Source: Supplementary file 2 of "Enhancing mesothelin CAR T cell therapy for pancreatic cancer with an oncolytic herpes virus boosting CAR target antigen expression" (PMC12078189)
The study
The authors built an oncolytic herpes simplex virus carrying the human mesothelin gene (HSV-MSLN) and test it together with CAR T cells directed against human mesothelin, using mouse pancreatic cancer cells in culture and in mice.

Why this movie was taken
It is the control condition of a time-lapse killing assay; companion movies show cells given virus, T cells or both. The cells are KPC mouse pancreatic ductal adenocarcinoma cells expressing RFP (red), not infected with HSV-MSLN; the control appears to have no T cells added, though the text does not spell this out. Red marks the cancer cells, and the total red area is the readout in the assay; grey is the transmitted-light image. Single panel, live cells at 37 °C and 5% CO2, 20X objective, one image per hour for 36 h. The printed clock runs from 00:00 to 00:36, which matches hours. The file has repeated frames (about 37 distinct of 61). Scale bar 100 µm.

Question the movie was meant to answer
How does the area covered by red cancer cells behave over 36 h without virus treatment?

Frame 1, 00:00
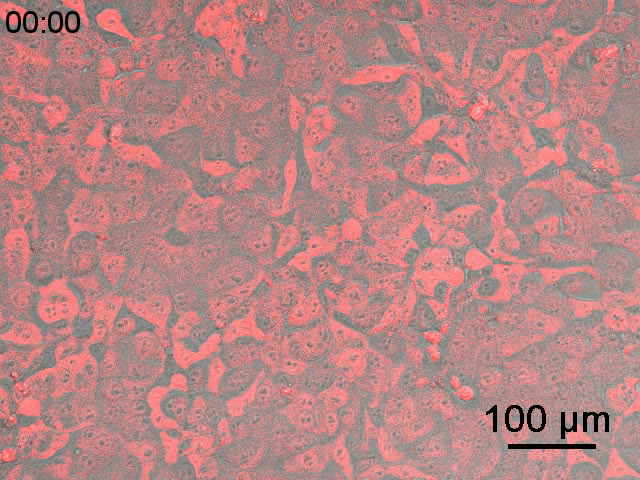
These KPC cells are pancreatic ductal adenocarcinoma cells, a line that typically carries mutant Kras and mutant p53, so they keep growth signalling on and escape normal checkpoints. Each living cell makes RFP and holds it inside an intact membrane; lysis would release it, so RFP area stands in for surviving tumour cells. Without HSV-MSLN these cells receive no viral human mesothelin, the antigen the CAR T cells recognise, and no viral lysis. The control therefore asks what the cancer cells do by themselves: divide, crowd, move or die at their background rate.

At the start the cells already form a nearly confluent epithelial sheet, flattened against one another with large nuclei and dark, prominent nucleoli, as expected of cells making many ribosomes for growth. RFP differs greatly between neighbours: some compact or spindle-shaped cells are intensely labelled, while broad, thin cells give only a speckled signal and a few almost none. Expression level and cell thickness probably both contribute, so RFP area could rise without new cells. A smooth, round, bright cell may be entering mitosis, though one frame cannot exclude detachment. Small, refractile RFP-positive clusters are probably dying cells or fragments, indicating modest baseline death. No small round T cells are evident.

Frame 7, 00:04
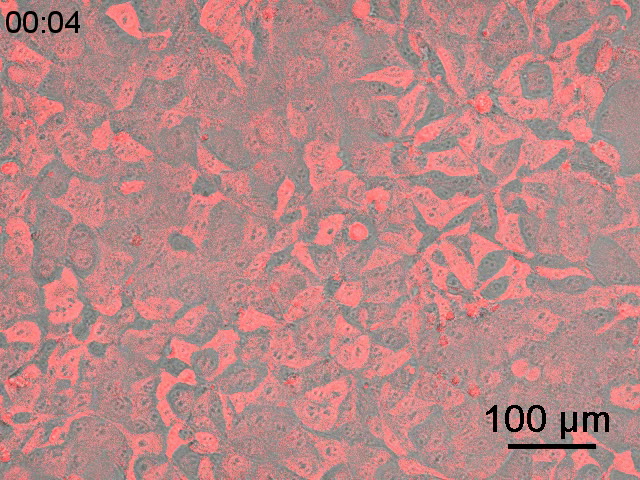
The KPC cells keep dividing while the crowded sheet rearranges, with no visible collapse of RFP coverage. In the lower right, a cell rounded by 2 h has become two touching, RFP-positive lobes at 4 h, best explained by mitosis: the cell loosens its substrate adhesions, rounds up under cortical actomyosin tension, then splits. Other cells round and later lose that shape, but hourly sampling leaves their outcomes uncertain.

The earlier possible mitotic cell near the centre weakens that reading: it appears still round after four hours, so prolonged mitotic arrest, detachment or engulfment by its neighbour are alternatives.

Right of centre, a compact RFP-high cluster spreads into angular and spindle-shaped cells, probably through adhesion and actin-driven protrusion. The grey spaces among them often contain nuclei, so they are RFP-low cells rather than bare substrate, and RFP area misses part of the tumour population. Small RFP-positive clusters persist, consistent with limited background death.

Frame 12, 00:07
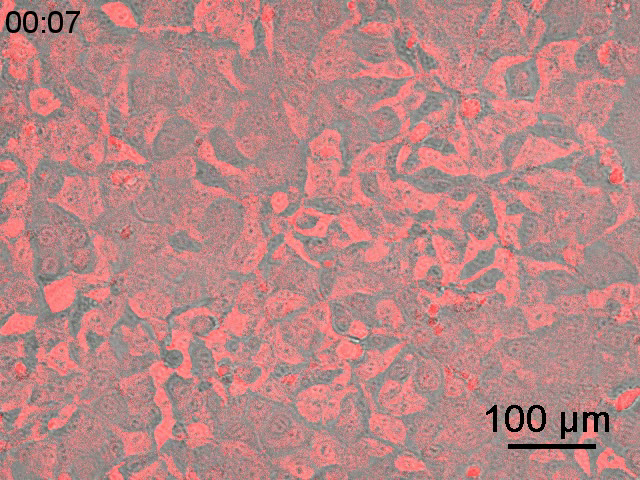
The KPC sheet keeps turning over: cells divide and remodel while a few appear to die, with no obvious net loss of RFP coverage. The central rounded cell gives up its smooth outline by 5 h, and two compact RFP-positive cells then lie close together there. Late division fits this, although hourly images cannot prove both are daughters; at any rate, the change weakens my earlier engulfment reading. The two-lobed pair in the lower right is no longer distinct, as expected if daughters reattach and flatten.

Near the right edge, an RFP-high cell follows another course: spread at 4 h, it rounds by 5 h and becomes a compact, granular cluster by 6–7 h. This is probably apoptosis, and it occurs without virus.

Around the RFP-low cell in the upper right, the encircling RFP-high cells separate into arcs, suggesting that neighbours exchange contacts and slide even at high density, probably through actomyosin contraction and adhesion turnover.

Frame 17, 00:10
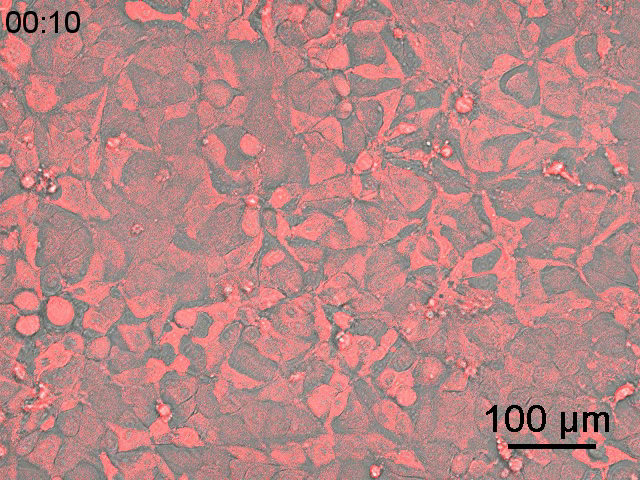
The KPC sheet keeps running division and death side by side, and RFP coverage does not obviously fall. Near the left edge, an angular RFP-high cell rounds by 8 h and is still a smooth, large sphere at 10 h, probably in mitosis, although two hours without visible division leaves mitotic delay or detachment possible. Beside it, two smaller, similar spheres now touch. They are probably daughters of a neighbour, since the large cell has not shrunk.

Left of the lower centre, a compact RFP-high body at 8 h becomes blebbed by 9 h and breaks into smaller pieces by 10 h. That sequence fits apoptosis, in which caspase-driven actomyosin contraction blebs and fragments the cell; its fragments still hold RFP, so RFP area lags behind death. A cluster right of the upper centre also breaks up from 8 to 9 h.

The focal plane shifts at 9 h, sharpening cell borders and raised bodies, so their greater number need not mean faster death.

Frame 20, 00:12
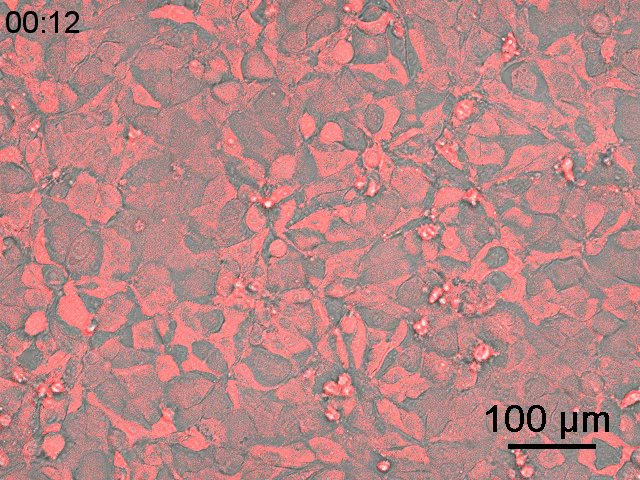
The KPC sheet keeps its RFP coverage roughly steady while individual cells change state quickly. Beside the left edge, the large sphere flattens by 11 h and is an elongated, angular cell by 12 h, with no sister cell obvious. My reading of mitosis there now looks less secure: transient loss of adhesion and re-spreading, or mitotic slippage, fits as well, though hourly images could miss a division. One of its two smaller neighbours also loses its round shape by 11 h, consistent with a daughter re-forming adhesions.

Near the lower centre, a rounded RFP-high cell and the RFP-high cell it touches are still smooth at 11 h, but two refractile, lobed clusters occupy their place at 12 h. This probably marks apoptotic blebbing and fragmentation within an hour. Other refractile clusters appear or become more prominent in the right half, so background death may be rising; drifting bodies could contribute. Because these fragments still carry RFP, they count toward area after the cell has probably died.

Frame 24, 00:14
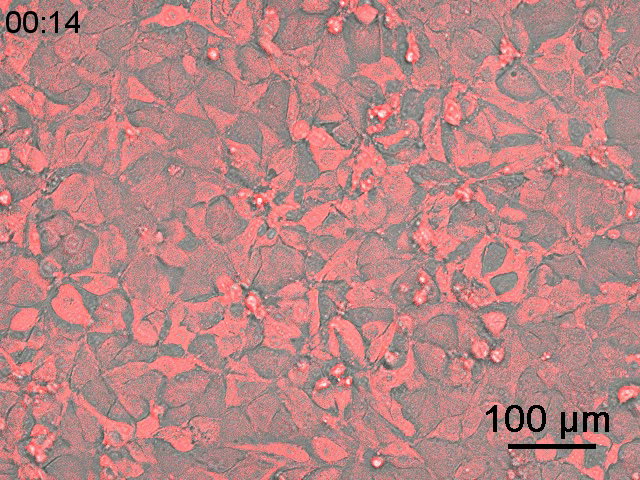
The KPC cells keep spreading into space in the crowded sheet while isolated neighbours die, so RFP coverage stays roughly steady. Above the centre, two separate rounded cells touch by 13 h; by 14 h one has become angular and flat while the other stays round. They could be daughters re-forming adhesions at different speeds, but they were apart first, so unrelated rounded cells meeting is also possible. Beside the left edge, the smaller neighbour also flattens, and the formerly spherical cell remains spread without blebbing, so its rounding was reversible rather than fatal.

Just right of them, a spread, RFP-high cell at 12 h is replaced by a lobed, refractile cluster at 13 h that persists at 14 h, which fits apoptosis, although a drifting fragment could have settled there. The lobed cluster near the lower centre shrinks, probably as pieces detach or neighbours engulf them. Other clusters shift or tighten, so my suggestion that death was rising remains unproven.

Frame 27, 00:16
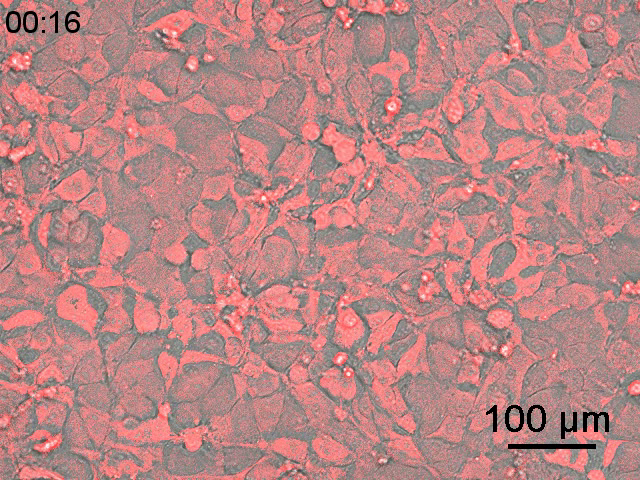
The KPC cells keep changing between spread and contracted states while sporadic death continues, leaving RFP coverage roughly steady. Above the centre, the angular RFP-high cell holds its shape through 15 h, then pulls in to a compact, lobed body by 16 h beside its still-round neighbour. So soon after spreading, a second mitosis is unlikely; actomyosin contraction with loss of adhesion, or early death, fits better, and my reading of these two as daughters settling down weakens further.

Left of centre, two smooth, similar RFP-high cells lie side by side by 15 h and are rounder at 16 h. They may be daughters, but I cannot identify a rounded parent.

Near the upper left, a spread cell still intact at 15 h is a refractile, granular cluster at 16 h, probably apoptosis. By contrast, the once-spherical cell near the left edge broadens further without dividing, confirming that it recovered its adhesion.

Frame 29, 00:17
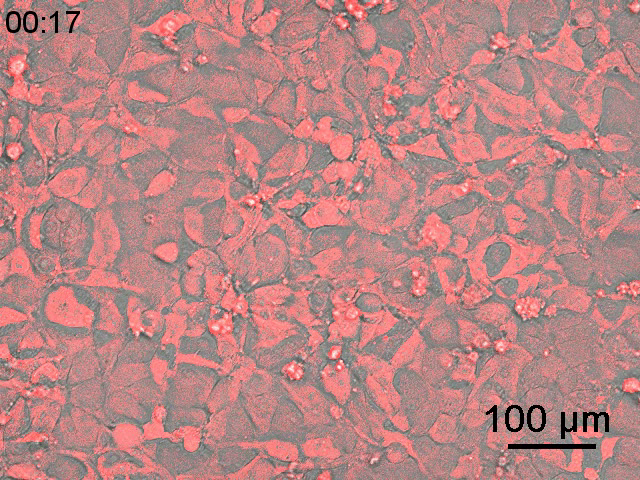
At least two KPC cells probably die in this hour, yet RFP coverage does not fall, because two deaths are a tiny part of a crowded sheet and their fragments keep their label. Near the lower centre, a smooth, rounded RFP-high cell becomes a lobed, refractile cluster; the refractile bodies just beside it were already there, so they are not new deaths. In the right half, a rounded cell gives way to a grape-like cluster slightly displaced from it, consistent with blebbing after its adhesions fail, though a drifting body could have replaced it. Crowding or nutrient depletion could drive such deaths, but one hour cannot establish a rising rate.

Other cells recover or round up. Farther left, a smooth RFP-high cell becomes indented with a few refractile bodies at its edge but does not break up. Of the two side-by-side cells left of centre, one turns angular and the other loses its compact outline, compatible with daughters re-spreading. Near the lower left, a spread cell gives way to a smooth sphere, possibly entering mitosis. Above the centre, the contracted, lobed body now shows a smooth, round portion without obvious fragmentation, so early death there is less certain.

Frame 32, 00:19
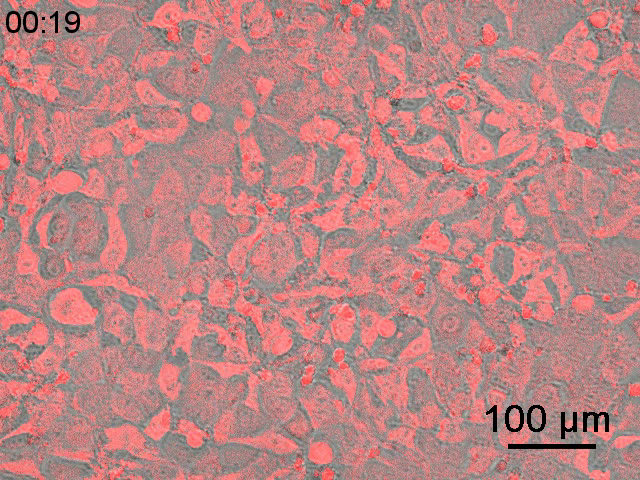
The KPC sheet now mainly shows cells rounding up and re-spreading, without a clear second burst of death. The share of the field with strong RFP edges up, from about 36% to 39%, though the focus shift at 19 h may contribute. Near the lower edge, an elongated cell becomes a smooth sphere by 18 h and remains one at 19 h. In the upper left, a spindle-shaped cell and, near the left edge, a broad angular cell also become compact and smooth. Mitotic entry would explain these shapes, but no division is visible yet.

The lower-left sphere I suggested was entering mitosis flattens by 19 h without an obvious sister cell, so reversible adhesion loss is equally plausible. Above the centre, the persistently rounded cell and the body below it elongate, probably by regaining adhesions, which further weakens early death there.

In the right half, the grape-like cluster scatters into smaller RFP-positive pieces by 18 h, consistent with late fragmentation of a dead cell. With focus shifted at 19 h, the clusters' altered contrast says nothing about the death rate.

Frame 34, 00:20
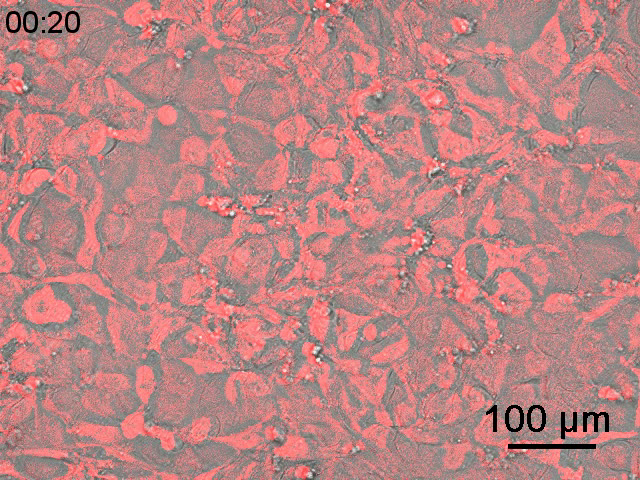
The KPC cells mostly regain adhesion this hour, with little sign of a new wave of division, and RFP coverage stays broadly steady. The sphere near the lower edge gives way to a flatter, irregular RFP-high cell with no clear sister. The two large compact cells near the left edge lose their smooth outlines without splitting, and the once-persistently rounded cell above the centre looks angular and flat. Reversible rounding through cortical contraction and adhesion turnover fits these outcomes better than the mitotic entry I suggested, although hourly images could miss a division. The upper-left sphere remains round, so mitosis is still possible there.

Right of centre, a refractile, granular cluster lies where a compact, lumpy RFP-high cell has stood since about 17 h, already granular on one side at 18 h. Gradual apoptosis probably explains this, though debris may have settled over the cell. The whole field has shifted and the focus has changed, so the sharper clusters elsewhere do not establish rising death.

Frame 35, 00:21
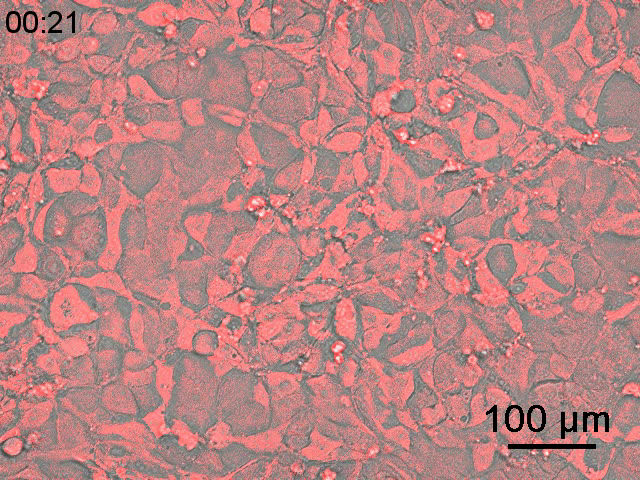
The KPC cells continue to re-spread within the sheet, and I see no clear division or new burst of death. The sphere in the upper left becomes a flatter, blocky cell with no obvious sister, so mitosis now looks less likely there, although a division could be hidden between hourly images. Above the centre, a compact RFP-high cell elongates into a smooth lens beside an angular neighbour, probably as adhesions regrow and contraction relaxes.

Right of centre, the granular cluster persists beside the same neighbours, which fits a dead cell whose fragments still hold RFP, though lodged debris remains possible.

Smooth, rounded RFP-low bodies stand out beside or within RFP-high cells. They could be low-expressing cells wrapped by neighbours, or vacuoles; the field and focus have shifted again, so their clarity does not show new engulfment or a real change in RFP area.

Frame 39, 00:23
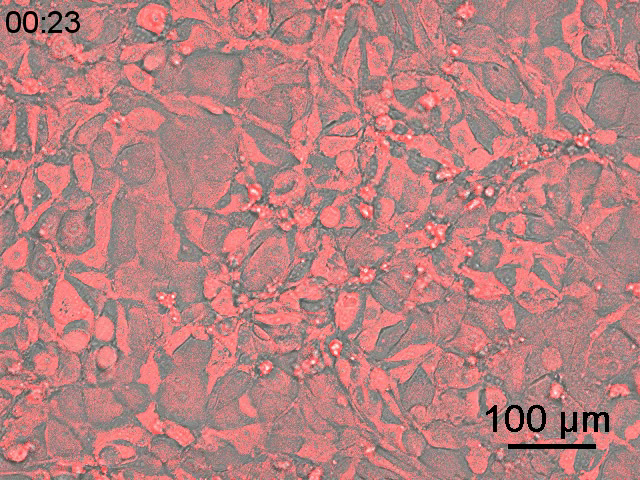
Several KPC cells round up again while their neighbours remodel, and strong RFP spreads over slightly more of the field, from about 39% at 21 h to 42% at 23 h. Growth, thickening of crowded cells and accumulating RFP could all do this. Near the lower left, RFP-high cells become compact by 22 h, and three smooth, rounded ones lie close together at 23 h; others stand near the centre and at the upper edge. Mitotic entry is possible, but with no split visible and so many earlier round cells re-spreading, reversible adhesion loss fits as well.

Just above the lower-left group, a large RFP-high cell, recognisable by its dark vesicles, stretches from a blocky to a tapering shape, so it is spreading or being pulled by neighbours rather than dying.

A refractile RFP-high cluster appears by 23 h over broad, RFP-low cells that remain spread. With no RFP-high cell there an hour before, settled debris is likelier than local apoptosis.

The clearest RFP-low sphere from 21 h is gone by 22 h and another opens into an elongated area, so stable engulfment now looks less likely.

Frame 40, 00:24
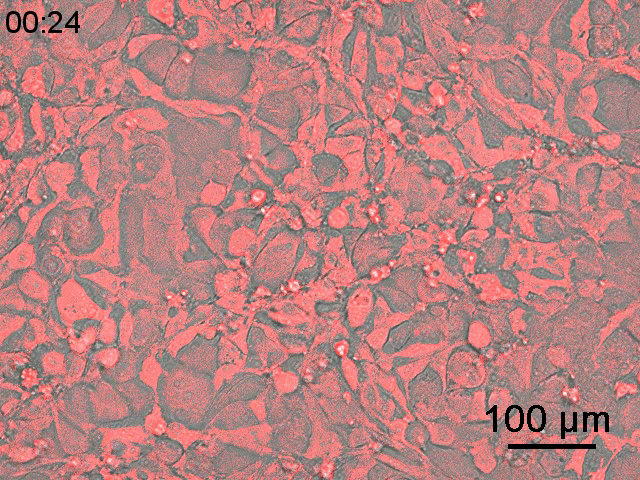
The KPC sheet keeps exchanging spread and rounded cells, and fragments of dead cells disperse while RFP coverage creeps up rather than falls. In the lower-left trio, one rounded cell becomes lobed and irregular, with bright bodies over it, while the other two lose their smooth outlines. No daughter pair is clear. Re-spreading fits the latter two; the lobed one could be dying or carrying debris. The vesicle-containing cell above them remains spread and intact.

Near the centre, one RFP-high cell stays round. Above it, a second gives way to spread RFP-high cytoplasm bordering an RFP-low cell, probably through renewed adhesion. In the lower right, another RFP-high cell becomes a smooth oval, so mitotic entry or reversible contraction is possible.

Right of centre, the grape-like cluster loosens into smaller RFP-positive pieces, consistent with late apoptotic fragmentation or drift. A granular cluster near the left edge may be a new death, but its origin is unclear.

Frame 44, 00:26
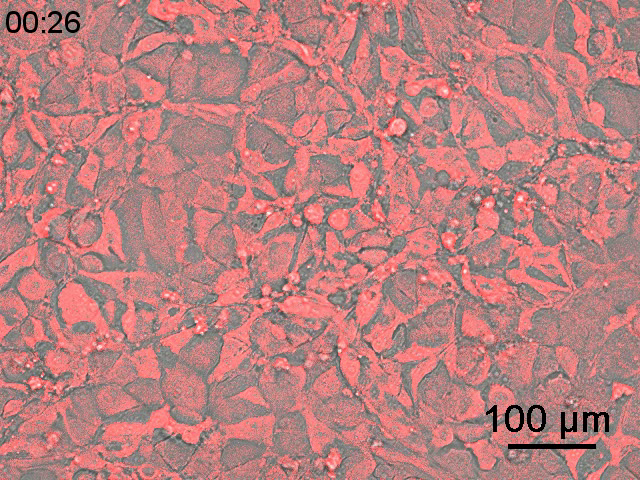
The KPC cells keep cycling between contracted and spread states, with no clear division, while strong RFP spreads from about 44% of the field at 24 h to 47% at 26 h. The rounded cell at the centre has held its shape since about 23 h, longer than most mitoses would need, so delayed mitosis or weak adhesion looks likelier. Its left neighbour turns lumpy by 25 h and nearly spherical by 26 h; with no shrinkage of the first cell, these are probably two separate cells rather than new daughters.

Above them, the RFP-high cytoplasm that had spread beside an RFP-low cell pulls into a compact oval, so that re-spreading was short-lived. Farther up, another RFP-high cell is a bright, refractile sphere by 25 h and stays one at 26 h. The smooth oval in the lower right gives way to a flatter, angular cell, favouring reversible contraction there.

In the lower-left group, small RFP-positive bodies replace the lobed cell by 25 h, making death more likely. Below the centre, a refractile body largely disappears by 26 h while the cell beneath stays spread, consistent with debris detaching. Such loss could lower RFP area without any fresh killing.

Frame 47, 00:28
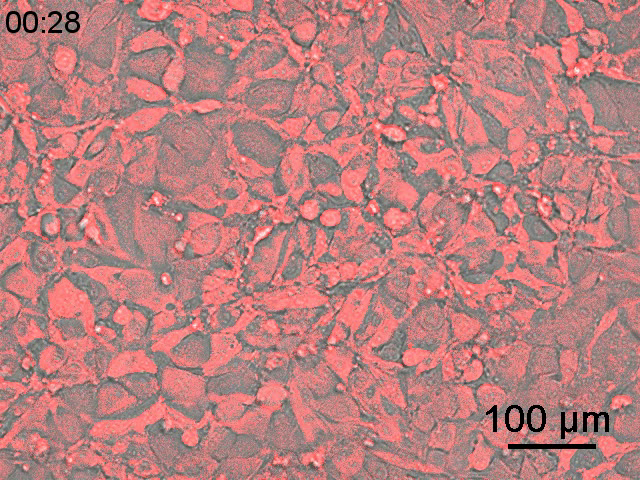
The KPC cells go on changing adhesion one by one: some tighten, others re-spread, and RFP coverage stays broadly steady with no clear division. The two rounded cells at the centre both stay smooth and undivided through 28 h. For the longer-lasting one, persistent weak adhesion or mitotic arrest now fits better than ordinary mitosis. Above them, the compact RFP-high oval becomes an indented, irregular cell against its RFP-low neighbour, and a bright sphere farther up lengthens into a lens by 28 h, probably as cortical tension relaxes. Just right of the central pair, a compact, lumpy body stands at 28 h where RFP-high cytoplasm was spread an hour earlier, so contraction or early death is possible.

Near the upper right edge, an RFP-high cell compact at 27 h is lobed with refractile bodies by 28 h, probably starting apoptosis, though settled debris could look similar. Right of centre, a refractile cluster shrinks by 27 h and is no longer distinct at 28 h, consistent with fragments dispersing. The vesicle-containing cell tapers, then broadens again, so it remains alive and mechanically active.

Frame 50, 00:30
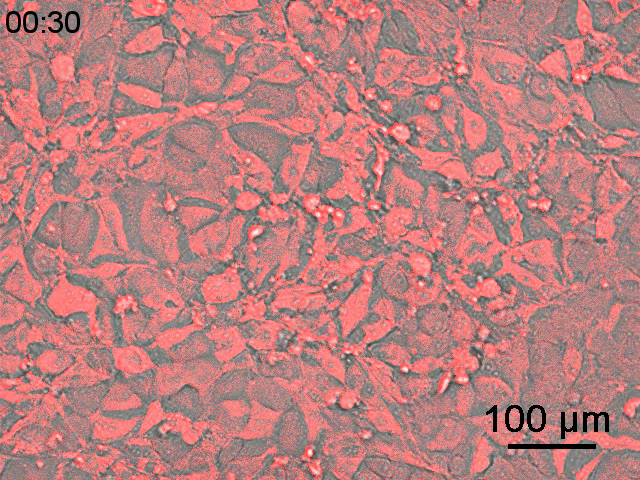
Death is the clearest process in the KPC sheet over these two hours, yet RFP coverage stays broadly steady: the dying cells are few, refractile debris covers only about 3% of the field, and most cells remain spread. The two long-rounded cells at the centre fail one after the other: the left one turns lobed and refractile by 29 h while its partner is still smooth, and by 30 h a string of small, bright RFP-positive bodies occupies their place. Apoptosis after prolonged mitotic arrest or loss of adhesion would explain this, so their rounding was probably not the reversible kind seen elsewhere. Farther up, by contrast, the lens-shaped cell is round again at 29 and 30 h without fragmenting.

Beside the vesicle-containing cell, which stays spread and intact, a compact RFP-high cell is smooth at 29 h but a grape-like cluster at 30 h, probably another apoptosis. In the lower right, refractile bodies gather around a rounded cell, from local death or drifting debris.

Neighbours still remodel without dying: left of centre an irregular RFP-high cell contracts into a compact block, and the upper-left sphere becomes angular without a visible sister. Death may be clustering again, but this does not establish a rising rate.

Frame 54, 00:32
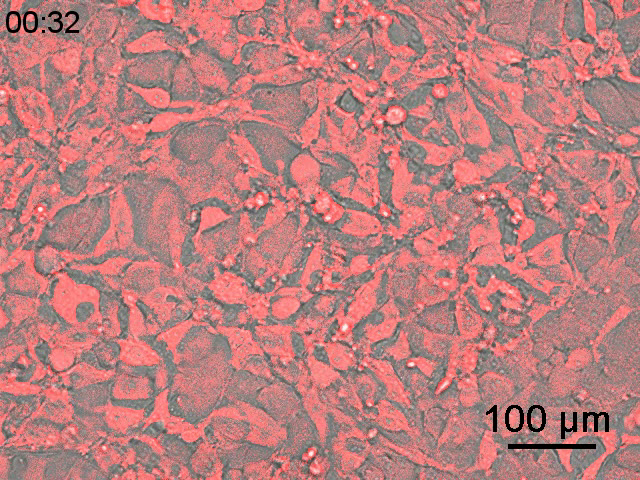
The KPC cells mostly change adhesion and clear dead fragments over these two hours, and strong RFP spreads a little further, from about 47% to 49% of the field. Near the centre, a spread RFP-high cell still elongated at 31 h becomes a large, smooth sphere by 32 h. Mitotic entry would explain such fast rounding, but no division is visible and reversible contraction is still possible. Below it, a speckled, spread cell has already contracted to an oval by 31 h and holds that shape. Right of centre, by contrast, a rounded cell gives way to spread RFP-high cytoplasm by 31 h, probably as adhesions regrow.

The fragments of the two dead central cells gather into a tighter cluster, while the grape-like cluster beside the vesicle-containing cell largely disperses. Left of centre, refractile bodies replace a smooth, rounded cell by 32 h; apoptosis fits, though relocated debris could look similar.

The vesicle-containing cell stays spread but develops a large, RFP-excluding round area by 31 h, perhaps a vacuole or an RFP-low neighbour it has wrapped around.

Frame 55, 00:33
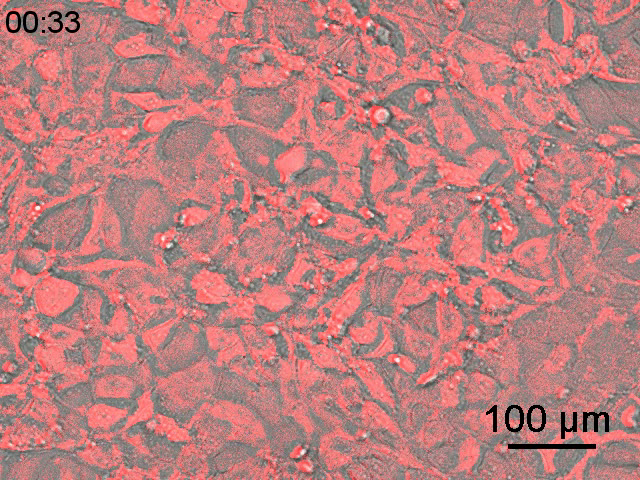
Adhesion returns in several contracted KPC cells, with no visible division and RFP coverage broadly steady. The large sphere near the centre becomes angular and tapering within an hour, without an obvious sister, so the mitotic entry I suggested is less likely than brief cortical contraction followed by re-spreading. The oval below it turns irregular and flatter, and right of the centre a compact, rounded cell gives way to spread RFP-high cytoplasm, probably as actin protrusions and adhesions regrow.

The vesicle-containing cell does the opposite: it draws into a compact, rounded block, and its large RFP-excluding area disappears. That argues against a stable vacuole or lasting engulfment; a collapsed vacuole or a neighbour slipping free could explain it.

The fragments of the two dead central cells persist as a labelled cluster. Left of them, refractile bodies appear beside an angular cell that stays intact, so relocated debris is likelier than new death there. The field and focus have shifted, so small differences in RFP texture are not informative.

